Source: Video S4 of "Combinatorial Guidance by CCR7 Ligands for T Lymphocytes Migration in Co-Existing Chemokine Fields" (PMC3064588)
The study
The authors place activated human peripheral blood T cells in a Y-shaped microfluidic channel coated with fibronectin, at 37°C, and film them in single or superimposed fields of CCL19 and CCL21, two chemokines that share the receptor CCR7. Cells are tracked by hand to measure direction and speed.

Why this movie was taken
It is the single-chemokine condition with a 100 nM CCL19 gradient, a dose the authors call super-physiological; a 5 nM CCL19 gradient was filmed separately. Transmitted-light time-lapse, one panel, no fluorescent marker shown. The green wedge at the right is a drawing of the gradient, wide and dark (high CCL19) at the bottom and narrow and pale at the top. The blue arrow marks the flow, from right to left. Recording was at 6 frames per min; the printed clock runs from 0 to 20 min. The last frame's picture is very close to the first, so clock and picture may not match throughout. Scale bar 100 µm.

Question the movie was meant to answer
How do T cells move in a 100 nM CCL19 gradient, and is there any preferred direction relative to it?

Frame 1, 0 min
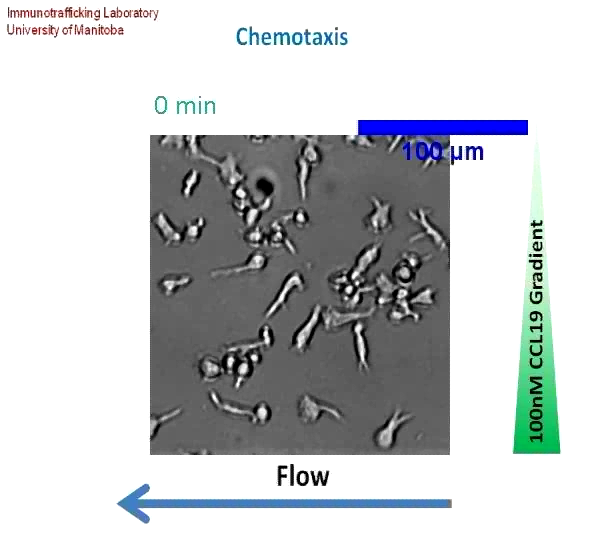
These are activated human T cells crawling on fibronectin, which their integrins can grip, while flow crosses the channel at right angles to a CCL19 gradient. T cells read CCL19 through CCR7, a Gi-coupled receptor. In other work, a higher share of occupied receptors on one side of the cell biases Rac and PI3K signalling and actin assembly there, while Rho and myosin II contract the rear, or uropod. CCL19 also strongly drives CCR7 phosphorylation, arrestin binding and internalisation. At 100 nM, well above the low-nanomolar affinity usually reported, most receptors are probably occupied on both sides of a cell, leaving little difference to read. The movie therefore tests whether cells climb the gradient, ignore it or move away from it.

The population is already adherent and largely polarised: many cells are drawn out to roughly 25–35 µm, with a bulky body and a thin process that is probably a trailing uropod. Others are broad, branched or rounded, and several sit in clusters, where contact could hinder steering. The long axes point in many directions, with no obvious common alignment to the gradient or the flow. The cells thus look ready to migrate, but a still frame cannot show which way they travel.

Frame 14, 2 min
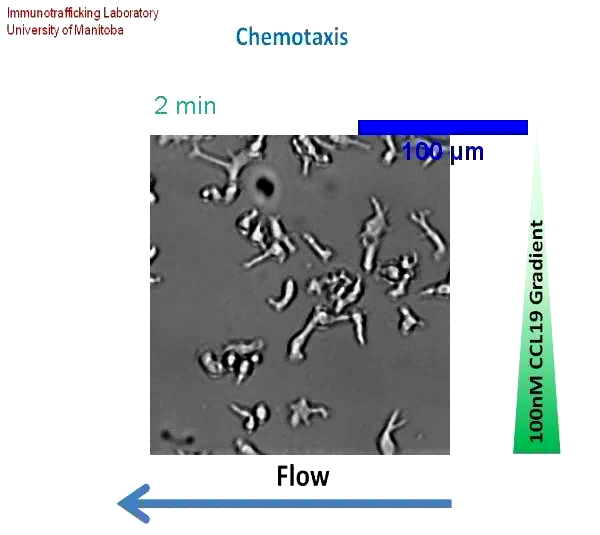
The T cells are crawling at typical speed, but they share no heading, so this interval shows motility more clearly than chemotaxis. Near the downstream edge, three cells move off with the flow, one also drifting toward low CCL19; another climbs out toward the low-CCL19 side. A central cell instead unbends and travels against the flow and toward higher CCL19. These cells cover roughly 20 µm in 2 min, or about 10 µm/min. Neighbours taking different paths argue against passive washing; actin protrusion and rear contraction probably drive them.

One elongated cell advances bulky end first toward the central cluster, then bends and appears to back away, suggesting contact can redirect the front. At the high-CCL19 side, another cell's thin process shortens by about 10 µm toward its body, supporting the uropod reading. Several clusters and a forked cell stay in place, probably held by adhesion. Near-saturated CCR7 fits the scatter, but so few cells cannot exclude a weak bias.

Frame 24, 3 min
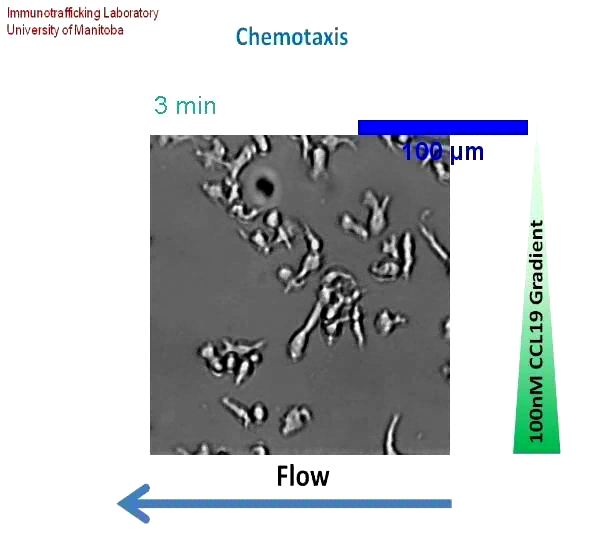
The T cells keep reshaping and changing neighbours, still without a common heading; in most counts more of the travelling cells shift toward low CCL19 than toward high. The central cell that had climbed stalls and shortens. The one that had bent and backed away from the cluster swings round instead, crawls about 26 µm against the flow and toward low CCL19, and ends up touching the stalled cell. Movement away from the source fits CCR7 signalling too even across the cell to set a course, and the earlier contact may also have redirected this front.

What looked like one long forked cell upstream separates into two bodies, probably overlapping cells parting. Nearby, another forked cell draws its prongs into a single thin, hooked tail while its body advances toward high CCL19 and against the flow. That fork was therefore probably a trailing, adherent rear being pulled in by myosin II, rather than two competing fronts. A three-pointed cell shifts about 12 µm downstream, mostly within some 20 s around a blended image, so its speed is uncertain.

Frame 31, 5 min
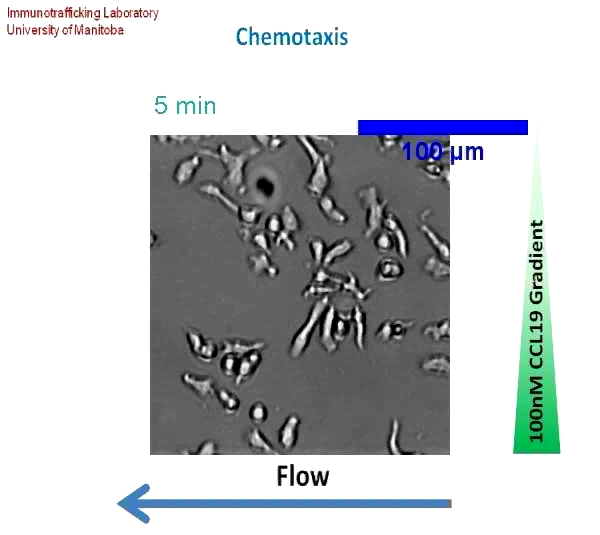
The T cells are breaking apart from one another and crawling on separate paths, so contacts here look transient. Most of those that travel now go away from the CCL19 source, roughly eleven toward low CCL19 for every three toward high, and more go with the flow than against it. The short cell near the centre leaves its contact and moves about 15 µm with the flow, while the body it touched resolves into two cells that shift against the flow and reach the central cluster.

Toward low CCL19, one cell advances about 10 µm up the gradient, bulky end first, drawing out a long tail, as expected if actin pushes the front while the uropod still grips fibronectin. Another cell instead travels downstream and down the gradient. A lean away from the source is not what simple attraction predicts. It fits near-saturated CCR7 giving little guidance, with drag, contacts or chance setting the paths, but does not prove it.

The central tangle loosens into distinct elongated cells that barely travel, and an upstream cell rounds up in place, probably through cortical contraction or weaker spreading.

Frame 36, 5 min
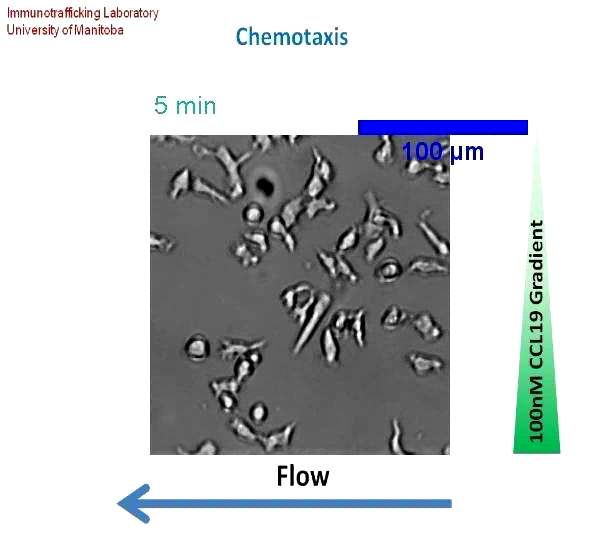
The T cells are dispersing from their contacts along opposing paths, again with no shared heading. Two central neighbours that met in a V part: one shifts about 7 µm toward low CCL19, the other a similar distance toward high CCL19, both slightly against the flow. Beside them, a parallel pair moves about 15 µm downstream and somewhat up the gradient, while a cell near the downstream, high-CCL19 side crawls against the flow. Flow alone cannot explain this, and near-saturated CCR7 remains a plausible reason for the scatter.

One long central spindle barely travels, but its high-CCL19 end tapers while its opposite end broadens. It may be swapping front and rear as actin assembly shifts between poles, though rotation could look similar. A tailed cell downstream draws in its process and rounds up, probably through myosin II contraction. Another rounded cell stays put, perhaps weakly spread or pausing.

On the low-CCL19 side, an apparent long-tailed cell resolves into a round body and a separate elongated cell, so apparent tails in crowded areas, perhaps including my last example, need caution.

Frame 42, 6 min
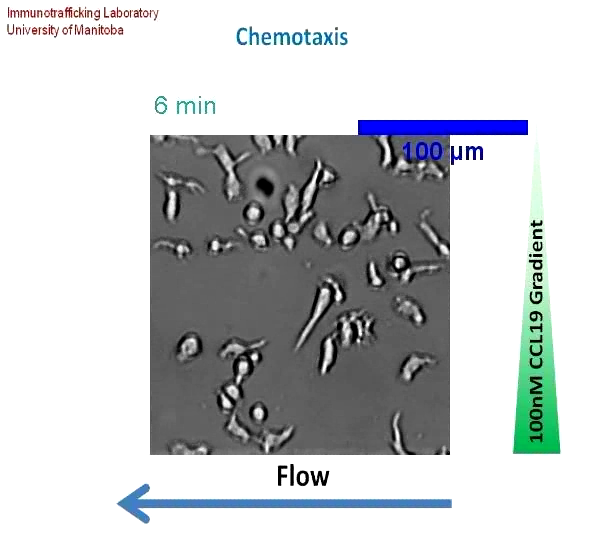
Most T cells are still crawling on their own headings, but two in the central tangle lose their grip on fibronectin and are swept away. They leave the side of the long spindle almost straight downstream and are soon out of view. At roughly 200 µm/min by the clock, they are far too fast for crawling, so integrin adhesion probably failed under shear. Flow can therefore carry weakly held cells, which would bias any track that includes them.

The crawlers show the opposite. The two V-paired neighbours part along the gradient, one moving about 18 µm toward low CCL19 and the other about 15 µm toward high, until it meets the spindle. A nearby cell climbs steadily, about 16 µm, toward high CCL19. At the downstream edge, one cell creeps against the flow, tail trailing, while another approaches it with the flow.

Such opposed paths in nearly the same CCL19 again fit near-saturated CCR7, without proving it. The spindle's thin tip stays put, probably an anchored uropod, while its broad end faces low CCL19.

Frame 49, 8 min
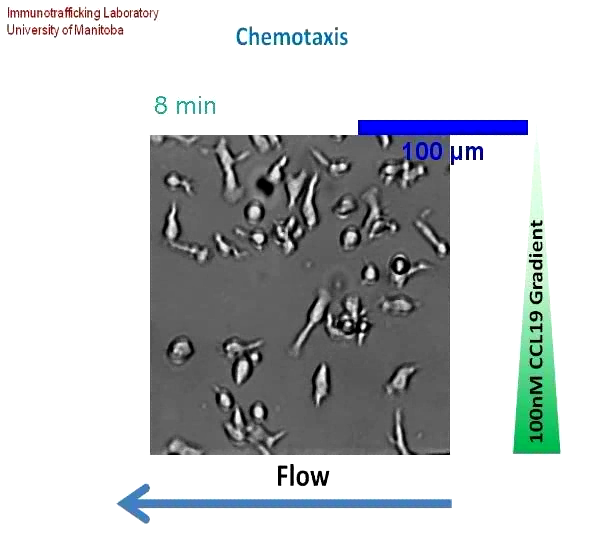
The T cells still share no heading along the gradient: about as many shift toward low CCL19 as toward high, and many more drift with the flow than against it. Some of the longest paths do go up. The cell beside the central cluster leaves it and crawls about 18 µm toward high CCL19 as a compact spindle, and a small cell slides a similar distance along the long spindle into that cluster. Near the low-CCL19 side, two more elongated cells also move up the gradient. CCR7 may be guiding some cells, but chance could give the same picture.

One tailed cell crawls against the flow and slightly toward low CCL19, while another joins the tangle downstream. A rounded cell appears abruptly in an empty gap, probably carried in by flow.

The long spindle's body shifts toward its thin end, which thickens. Its rear may have become a front, or myosin II may be pulling the body toward an anchored tip, so my uropod label is uncertain.

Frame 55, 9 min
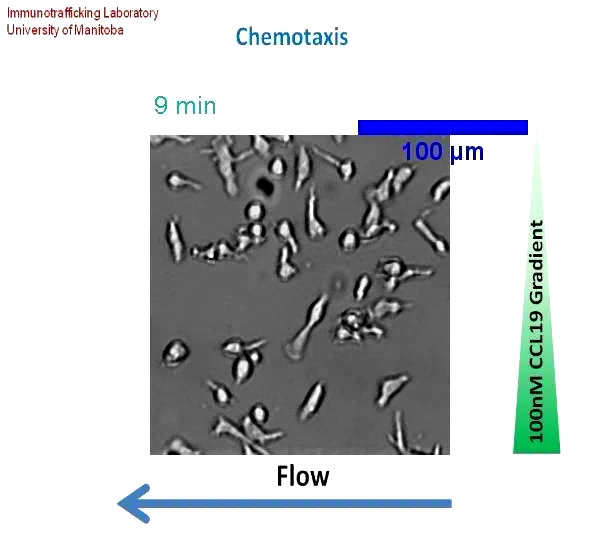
A few T cells now climb toward high CCL19, the first hint of a shared direction, though they barely outnumber those going the other way. One leaves the low-CCL19 tangle and advances about 15 µm up the gradient, and a neighbour creeps the same way, bulky end first with a thin tail. Three others, one small and two elongated, move up to about 10 µm up the gradient while drifting downstream. Flow could add the sideways drift, but as drawn it runs across the gradient and cannot supply the climb. CCR7 may thus still resolve some slope at 100 nM, though the sample remains small and one cell travels about 13 µm toward low CCL19.

The long spindle flares into a broad fan at its formerly thin, high-CCL19 end, while the opposite end tapers. This favours a new actin-rich front over an anchored uropod, probably a reversal of polarity.

Elsewhere, the central cluster reshuffles without dispersing, suggesting persistent adhesion. One rounded cell vanishes abruptly, probably carried off by flow, while another elongated cell rounds up in place, presumably contracting its cortex.

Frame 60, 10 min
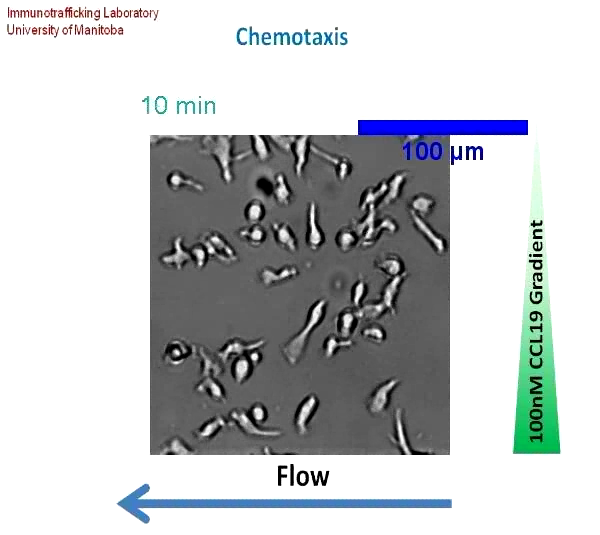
A clear lean toward high CCL19 now appears, with roughly nine cells climbing for every two that retreat, most of them in the low-CCL19 half. A rounded cell on that side elongates again and advances about 13 µm up the gradient, so rounding here can be a reversible pause. A tailed cell below it moves several micrometres the same way, bulky end first, as do two compact cells on the high-CCL19 side, one also drifting downstream. Two elongated cells near the low-CCL19 edge instead retreat down the gradient. CCR7 is probably biasing steering, perhaps most easily where CCL19 is lower and fewer receptors should be occupied.

One cell leaves its partner up the gradient, then swings its axis along the flow and broadens downstream. Its front may be turning because the chemokine signal holds it only loosely, though shear could contribute.

An elongated cell appears briefly beside the central cluster, and a similar one then appears about 80 µm directly downstream, too far to have crawled. It was probably swept there by flow. The spindle keeps its fan toward high CCL19 but barely advances, so its repolarisation has not yet become sustained migration.

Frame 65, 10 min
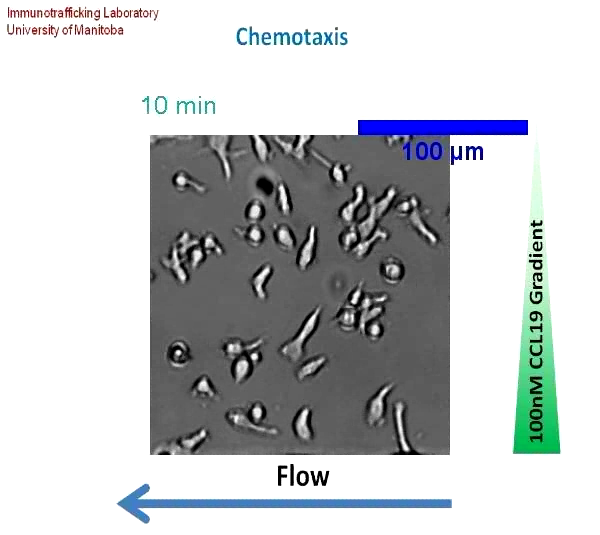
The T cells lean strongly toward high CCL19, about eleven climbing for one or two retreating, and they drift downstream together: 14 or more shift with the flow and none against it. Their paths are therefore diagonal. The climb fits CCR7 steering, while the sideways part probably comes from flow; in other work, CD4 T cells crawl with the flow on VCAM-1 but against it on ICAM-1 [PMC6527389], so the adhesive surface may matter.

The cell that had turned along the flow spreads a broad front, splits it into opposed lobes, keeps the one facing high CCL19 and ends up aligned with the gradient. Small differences in Gi signalling, and thus Rac-driven actin assembly, may favour one lobe, though chance could also pick it. Another cell leaves the central cluster and crawls about 13 µm up the gradient while drifting downstream, and a tailed cell nearer low CCL19 advances about 10 µm, drawing in its tail. A long upstream cell pulls back toward low CCL19.

The spindle's fan narrows and forks without advancing. The cluster contracts as a linking cell retracts, leaving a rounded neighbour behind. The cell swept downstream earlier disappears, and a rounded one appears only briefly upstream, both probably carried by flow.

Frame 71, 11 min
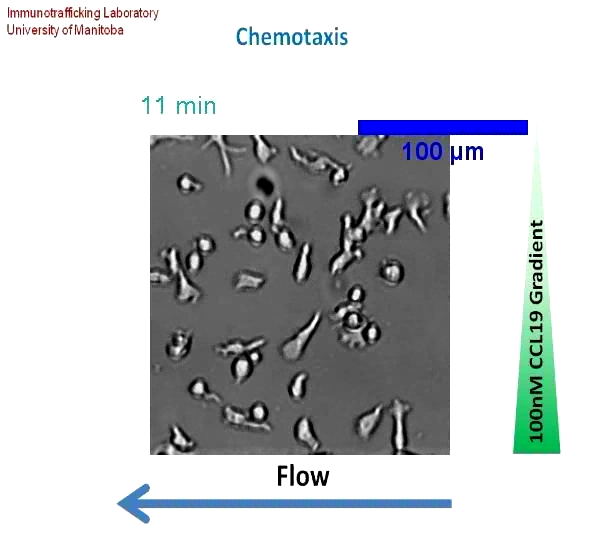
The T cells' lean toward high CCL19 grows clearer. A small cell below the spindle first curls one end toward high CCL19, then swings its body behind it and ends up aligned with the gradient, about 12 µm higher and slightly downstream. It steers by turning its existing front, as expected if CCR7 biases actin assembly along one edge. At least three other cells climb about 8–10 µm, and the downstream cluster sends out a cell with a fan toward high CCL19 and a trailing tail. I now think some directional sensing at 100 nM is likely, though it is not dominant.

Other fronts disagree: one upstream cell and one at the high-CCL19 edge broaden toward low CCL19, and a cell aligned with the gradient flares and swings along the flow.

The spindle's fork merges into one broad front as its tail shortens slightly, suggesting better front–rear coordination. In the central cluster, a ruffled sheet spreads toward high CCL19, probably an actin-driven lamella, while its neighbours stay rounded.

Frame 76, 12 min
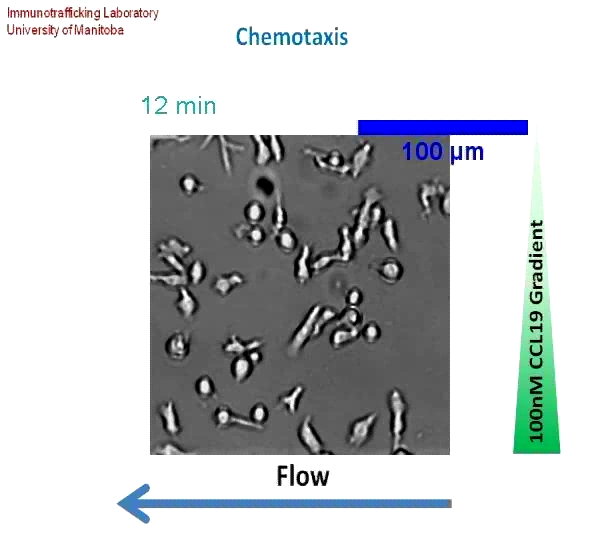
The T cells' lean toward high CCL19 lapses, with about as many cells moving down the gradient as up and no net drift with the flow. The small cell below the spindle climbs another 8 µm or so, then splits its leading end into two lobes, as if competing actin fronts have reopened the choice of direction. A cell beside the low-CCL19 tangle climbs about 10 µm and one in the downstream cluster a little less. Near the high-CCL19 edge, however, one cell crawls about 12 µm down the gradient, and a tailed neighbour shifts the same way, so CCR7 steering looks intermittent.

The spindle loses its fan, and a cell reaching out from the central cluster comes to lie against its rear. Contrary to my last note, its coordination did not hold. The cluster's ruffled sheet also collapses into a compact body, so that lamella was transient.

A rounded downstream cell flattens and travels roughly 17 µm with the flow, again showing that rounding can be reversible. Another cell compacts around a long, thin tail, probably because its rear adhesions release slowly.

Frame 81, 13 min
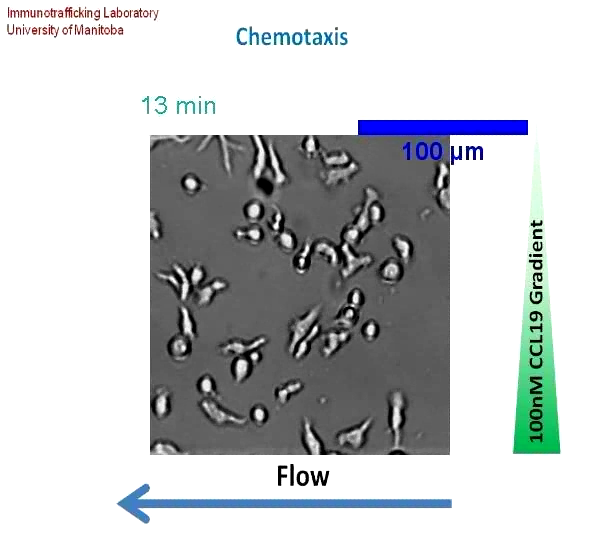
The T cells stay divided along the gradient, with climbing and retreating cells about equal overall, though most again drift with the flow. At the low-CCL19 edge, two cells side by side each push a leading end about 12 µm up the gradient, and a cell in the downstream cluster climbs a similar distance until it meets a rounded neighbour. In the low-CCL19 tangle, one cell climbs about 10 µm and spreads a broad, pronged front, while its neighbour bends into an arch. The cell beside the spindle leaves the central cluster and slides along it toward high CCL19, perhaps using the spindle's surface as a guide.

The small forked cell merges its lobes, bends and swings toward the flow axis without climbing. This fits competing actin fronts, but the survivor need not face the chemokine.

The long-tailed cell re-spreads downstream and toward low CCL19 as its tail pulls free of a rounded neighbour, supporting slow rear release. Two downstream cells also move down the gradient, one about 16 µm. CCR7 probably biases steering at times without enforcing it.

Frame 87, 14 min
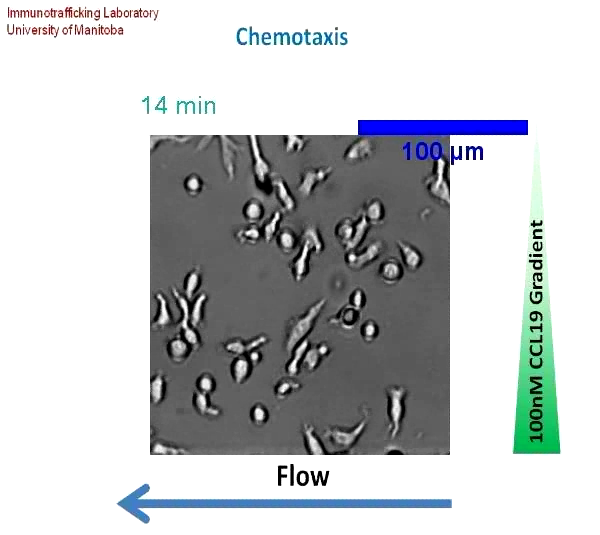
The T cells' lean toward high CCL19 returns, with roughly eleven climbing for every three retreating, nearly as marked as at 11 min. Both long cells at the low-CCL19 edge climb, one by about 17 µm; its neighbour stretches a long tail behind its bulky end, probably because rear adhesions release slowly. In the downstream cluster, at least two cells move 12–20 µm up the gradient. A central-cluster cell leaves its rounded partners and heads downstream and up the gradient, while the cell beside the spindle slides on past it, perhaps still guided by contact. Climbing from several starting places makes partial CCR7 steering at 100 nM more likely than chance.

Steering remains loose. Two touching cells near low CCL19 separate, one going with the flow and the other against it and down the gradient. The pronged front in the low-CCL19 tangle collapses, and its cell realigns along the flow. Nearby, a rounded cell extends toward high CCL19 while the arched cell swings against it. A curved high-CCL19 cell draws in its upstream process, probably by myosin II contraction.

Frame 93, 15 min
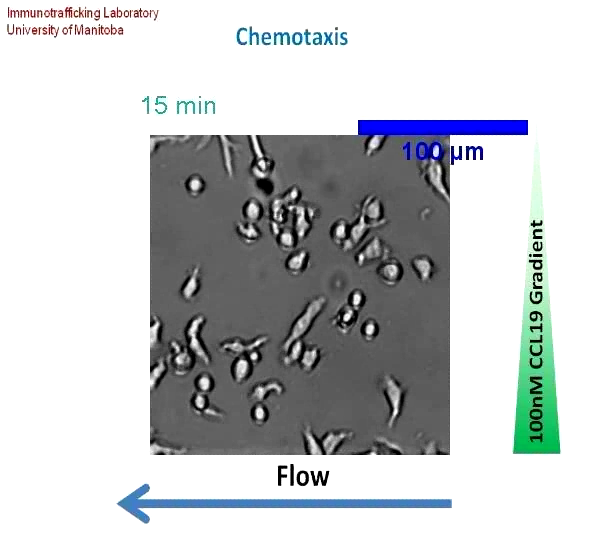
The T cells' lean toward high CCL19 fades, leaving climbing and retreating cells nearly balanced, and contacts dominate the low-CCL19 side. There, an elongated cell climbs from beside the long-tailed cell while another comes in with the flow, and both join a tight tangle. A third, extended toward high CCL19, parts from its arched neighbour and compacts as its rear pulls in, probably through myosin II, without climbing further. Adhesion or crowding could be overriding CCR7 steering here.

In the downstream cluster, two cells climb roughly 10 µm or more. Farther upstream, a teardrop cell also climbs, against the flow, and rounds up. Yet a tailed high-CCL19 cell moves about 6 µm down the gradient, broad end first, showing that its polarity can oppose the chemokine.

The cell beside the spindle shortens and stalls, so the guided sliding I proposed did not continue. Below it, a small cell crawls about 11 µm downstream, arching so that one end faces high CCL19.

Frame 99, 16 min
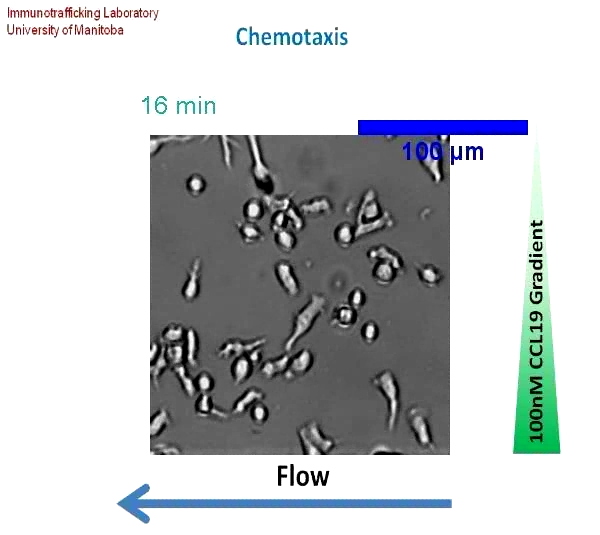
The T cells now show no net lean along the gradient, with at least as many moving toward low CCL19 as toward high. A compact cell below the low-CCL19 central tangle spreads into a broad, pronged shape, then draws out along the gradient and climbs about 10 µm. It may have settled competing actin protrusions into one front, with CCR7 perhaps favouring the winner. A cell also extends out of the downstream cluster toward high CCL19, and a small cell leaves the large central spindle, heading up the gradient and downstream.

The spindle now narrows its high-CCL19 end into a thin tail and broadens the opposite end, barely travelling. Nearer the source, the tailed cell keeps its broad end toward low CCL19, and another enters from the high-CCL19 edge and moves about 12 µm down the gradient. CCR7 signalling therefore does not dictate which pole leads.

One cell escapes the low-CCL19 tangle against the flow, so it must be crawling actively, while an upstream neighbour arches around a rounded cell, held perhaps by contact.

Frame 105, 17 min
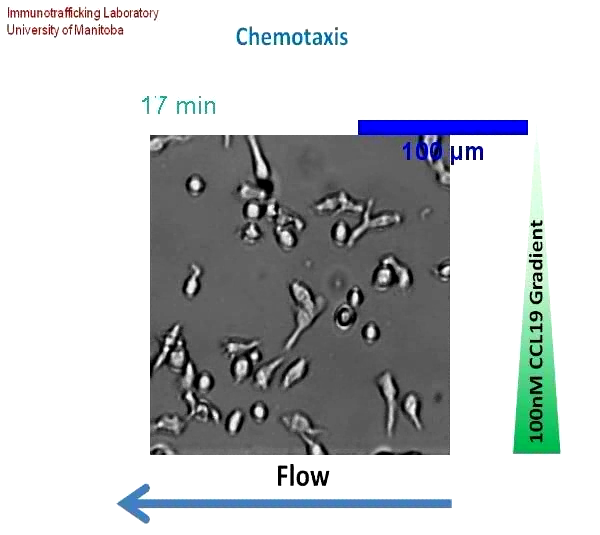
The T cells climb again in the downstream cluster, where up-gradient moves clearly outnumber retreats, while the rest of the field stays divided and the cells nearest the source oppose them. In that cluster, two slender cells climb about 13 µm until the leading one reaches a rounded neighbour. Nearby, an arched cell compacts and moves about 13 µm up the gradient with some downstream drift. A central cell advances up the gradient while also moving against the flow, until it touches the spindle, so drag cannot explain its path. The earlier net drift with the flow is no longer evident.

Closer to the source, one cell crawls about 12 µm down the gradient, body leading and tail trailing, and another near the edge spreads the same way and downstream. Stronger CCR7 saturation or desensitisation there could weaken or redirect steering, but this is a guess from few cells.

The cell arched over a rounded neighbour slides around to its upstream side, so contact is guiding it more than holding it. The spindle stays put, probably still firmly adherent.

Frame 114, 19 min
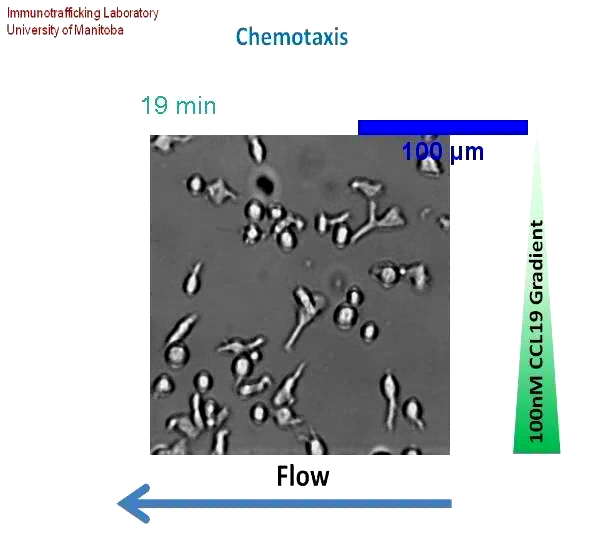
The T cells still climb mainly in the downstream, high-CCL19 half, while those at the low-CCL19 side disperse in mixed directions. A slender cell in the downstream cluster advances about 18 µm up the gradient until it lies beside a neighbour, and another climbs about 13 µm while drifting downstream. Nearby, a compact spindle climbs about 9 µm, drawing out a tail that is probably slow to release. Its neighbour bends into an S and swings along the flow, so CCR7 steering remains loose.

Toward low CCL19, one cell crawls about 18 µm downstream and spreads several prongs. A touching pair separates: one climbs to a rounded cell, while the other moves against the flow and down the gradient, then fans out. The arched cell also leaves its rounded partner against the flow, so that contact was temporary.

The two tailed cells near the source barely travel, so the down-gradient movement there was not sustained, weakening my desensitisation guess.

